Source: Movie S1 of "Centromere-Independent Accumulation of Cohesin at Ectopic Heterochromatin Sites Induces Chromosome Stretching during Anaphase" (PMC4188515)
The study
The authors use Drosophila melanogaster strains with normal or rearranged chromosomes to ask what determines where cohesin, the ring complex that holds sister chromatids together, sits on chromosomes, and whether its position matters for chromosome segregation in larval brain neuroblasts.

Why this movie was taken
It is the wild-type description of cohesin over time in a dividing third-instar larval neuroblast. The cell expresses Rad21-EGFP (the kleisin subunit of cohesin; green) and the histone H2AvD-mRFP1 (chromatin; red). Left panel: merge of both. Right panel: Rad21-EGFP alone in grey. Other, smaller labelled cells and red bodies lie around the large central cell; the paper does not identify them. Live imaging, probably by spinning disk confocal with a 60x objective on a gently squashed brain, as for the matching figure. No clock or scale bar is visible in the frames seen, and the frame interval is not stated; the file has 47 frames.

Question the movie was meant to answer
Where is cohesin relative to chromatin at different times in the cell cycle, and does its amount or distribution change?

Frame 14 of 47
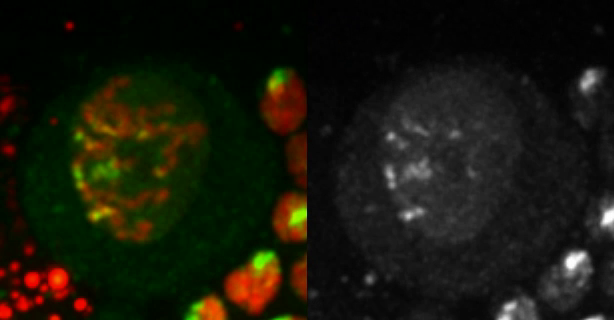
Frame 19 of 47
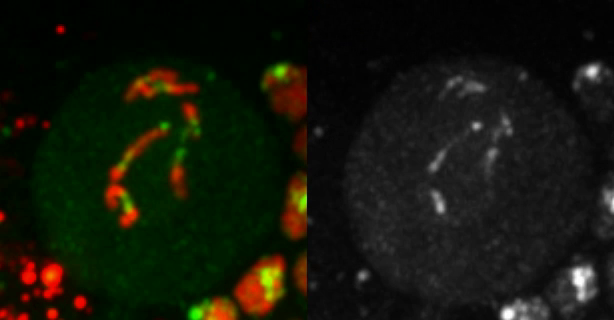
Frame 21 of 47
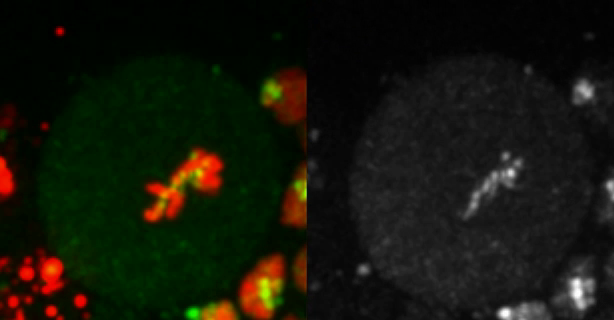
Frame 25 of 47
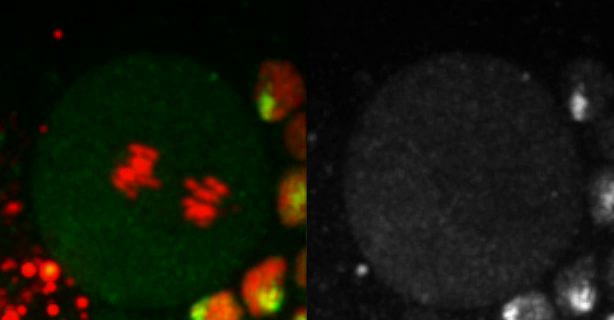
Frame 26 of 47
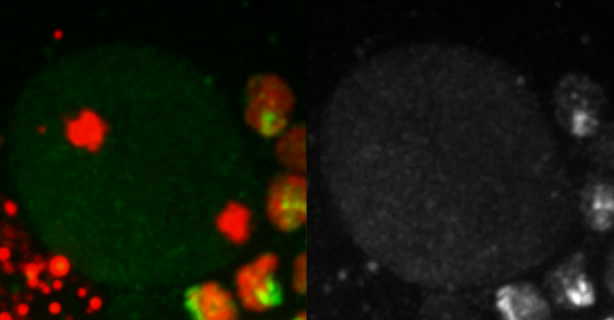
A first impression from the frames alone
Some cohesin-rich segments carry almost no H2AvD even on mitotic chromosomes. Seen: at frame 18 a compact Rad21 body next to a chromosome end has almost no H2AvD. At 19 a Rad21-rich stretch links two H2AvD-bright segments, and a Rad21 focus caps another chromosome end. At 20 a Rad21 focus lies beside, not on, the H2AvD mass. Other Rad21 segments overlap H2AvD clearly, so a general channel offset does not explain it. Inference: these may be satellite or rDNA-containing sex-chromosome heterochromatin low in H2AvD, under-condensed chromatin, or cohesin assemblies held by a nucleolar remnant. The notes discuss an H2AvD-poor body near the nucleolus, but its persistence onto condensed chromosomes suggests a chromosome-intrinsic property.

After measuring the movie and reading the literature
Some cohesin-rich chromosome segments barely show a histone marker
In one filmed fly neural stem cell entering mitosis, one to three of eight spots rich in the sister-holding protein cohesin showed very little of the histone label used to mark chromatin, and a second cell in the paper's own figure looks similar by eye; whether this chromatin truly lacks the histone is untested.

What could not be tested comes first. No opened movie shows another cell with Rad21, H2AvD and separated chromosomes (0 of 5), and there is no DNA dye, second histone or chromosome probe at this stage. The cause is therefore open, and the count is one movie cell plus one figure cell judged by eye.

What is seen is clear. Cohesin marks pericentric heterochromatin in fly neuroblasts, and H2AvD-mRFP1 is meant to show chromatin. Around nuclear opening in Movie S1 they disagree at a minority of sites. With peaks picked automatically, 1 of 8 Rad21 peaks is low in red in each of frames 15-18, and 3 of 8 in frames 19 and 20, with values of 0.14-0.27 of reference in frames 18-20 against 0.59 or more for the rest. At frame 18 the low body is also the brightest Rad21 body. At frame 19 red along a Rad21-rich line between two bright arms drops from 189 to 10-16 and returns to 182. A general offset between channels does not explain it: other segments align best within 3 pixels, the frame-18 body not within 12. One cell in Figure 2A, at prophase, shows a red chromosome continuing as a faint, Rad21-bright end.

The first reader's list needs trimming. The cap at frame 19 adjoins a labelled arm, and one point of the link is only moderately low. Persistence from the G2 nucleolar body is not supported as a strong deficit, because in frames 1-12 that body is mildly low or normal. The deficit emerges as other segments condense, which fits loosely packed chromatin as well as, or better than, an H2AvD-poor composition.

Other evidence also runs against an intrinsic lack. The authors report 1.45-fold more H2AvD in interphase heterochromatin; interphase frames 36-44 agree; mapped X heterochromatin is H2Av-rich; and the same label was chosen elsewhere as a total-chromatin marker.

My best reading, an inference at about 55%, is proximal sex-chromosome heterochromatin near rDNA, because the segments neighbour the nucleolus and then lie at the ends of short arms. Fourth chromosomes could explain isolated dots, and movement between exposures single displaced foci; neither suits the long link.

The paper shows the effect in Figure 2A without comment, and I found no paper describing it. What remains new is small: a caution that this marker can leave a cohesin-rich segment nearly invisible in prometaphase. A DNA dye with rDNA and satellite probes, in sexed larvae, would settle it.

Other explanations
Probabilities overlap, because isolated foci and the link may differ in cause.
1. Under-condensed heterochromatin/rDNA (every histone dilute), the likelier mechanism inside the main explanation. For: the deficit appears only as other segments condense (frames 15-18: 0.47, 0.42, 0.43, 0.22), and is mild or absent in G2. Against: the frame-18 Rad21 body is compact. Untested without a DNA dye.
2. H2AvD-poor chromatin as an intrinsic property, about 25%. For: a compact, Rad21-bright body with little red at frame 18. Against: G2 values, interphase enrichment and published H2Av mapping.
3. Fourth-chromosome dots, about 15-20% for isolated foci. For: Fig 1B inset shows strong Rad21 on the tiny fourth chromosome. Against: the link at frame 19 is too long.
4. Motion between exposures or focus difference, about 15%. For: chromosomes move fast around nuclear opening; exposure order and z-sampling are not stated for this movie. Against: low foci in six successive frames (15-20), neighbours stay registered, similar still in Fig 2A.
5. Cohesin on a nucleolar remnant without DNA, about 10%. Against: linear continuity with two arms at frame 19.
6. Compression or display clipping, under 5%: cannot lower only some segments by this factor.

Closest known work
Nearest, opened: PMC4188515 (source). Same: Rad21-rich pericentric segments in neuroblasts, and the effect visible in Fig 2A. Left as new: only the remark that some of these segments show little H2AvD-mRFP1 in prometaphase.
PMC3124471 (opened, passages): H2Av mapping; similar density in eu- and heterochromatin, four-fold higher in mapped X heterochromatin. No mitosis, no cohesin; points against an H2Av-poor X block, though unassembled repeats are scarcely sampled (inference).
PMC3019107 (opened, passages): His2AvD-mRFP1 as a total-chromatin marker in live neuroblast mitosis, enriched in the chromocenter; no H2AvD-poor segment in the passages read.
PMC4207652 (opened, passages): poorly condensed heterochromatin in Top2-depleted brains; so region-specific weak packing is known in mutants, while this is wild type.
Not opened beyond abstract openings: PMC9736023, PMC6947172.

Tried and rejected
Whole-image channel offset: rejected by the shift scan. The roughly 4.5 px left/right offset is panel cropping; ratios used the merge only. 'All heterochromatin is H2AvD-poor': rejected by normal Rad21 segments, Fig S3A and interphase frames 36-44. 'Strong deficit carried over from G2': not supported; frames 1-12 are mildly low at most at the bright body. Brightest-focus measurement at frame 29 picked a structure outside the nucleus and was discarded; two zero-red peaks in frames 6 and 7 at (203,78) and (201,77) lie away from the chromatin and were not counted. Movies S3, S4, S5, S6, S9 could not test it; gaps between histone segments on stretched chromosomes in Movie S6 were seen but not measured, have no Rad21 label, and are not used as evidence. Nine literature searches on titles and abstracts of open papers found no report; this is a limited search.

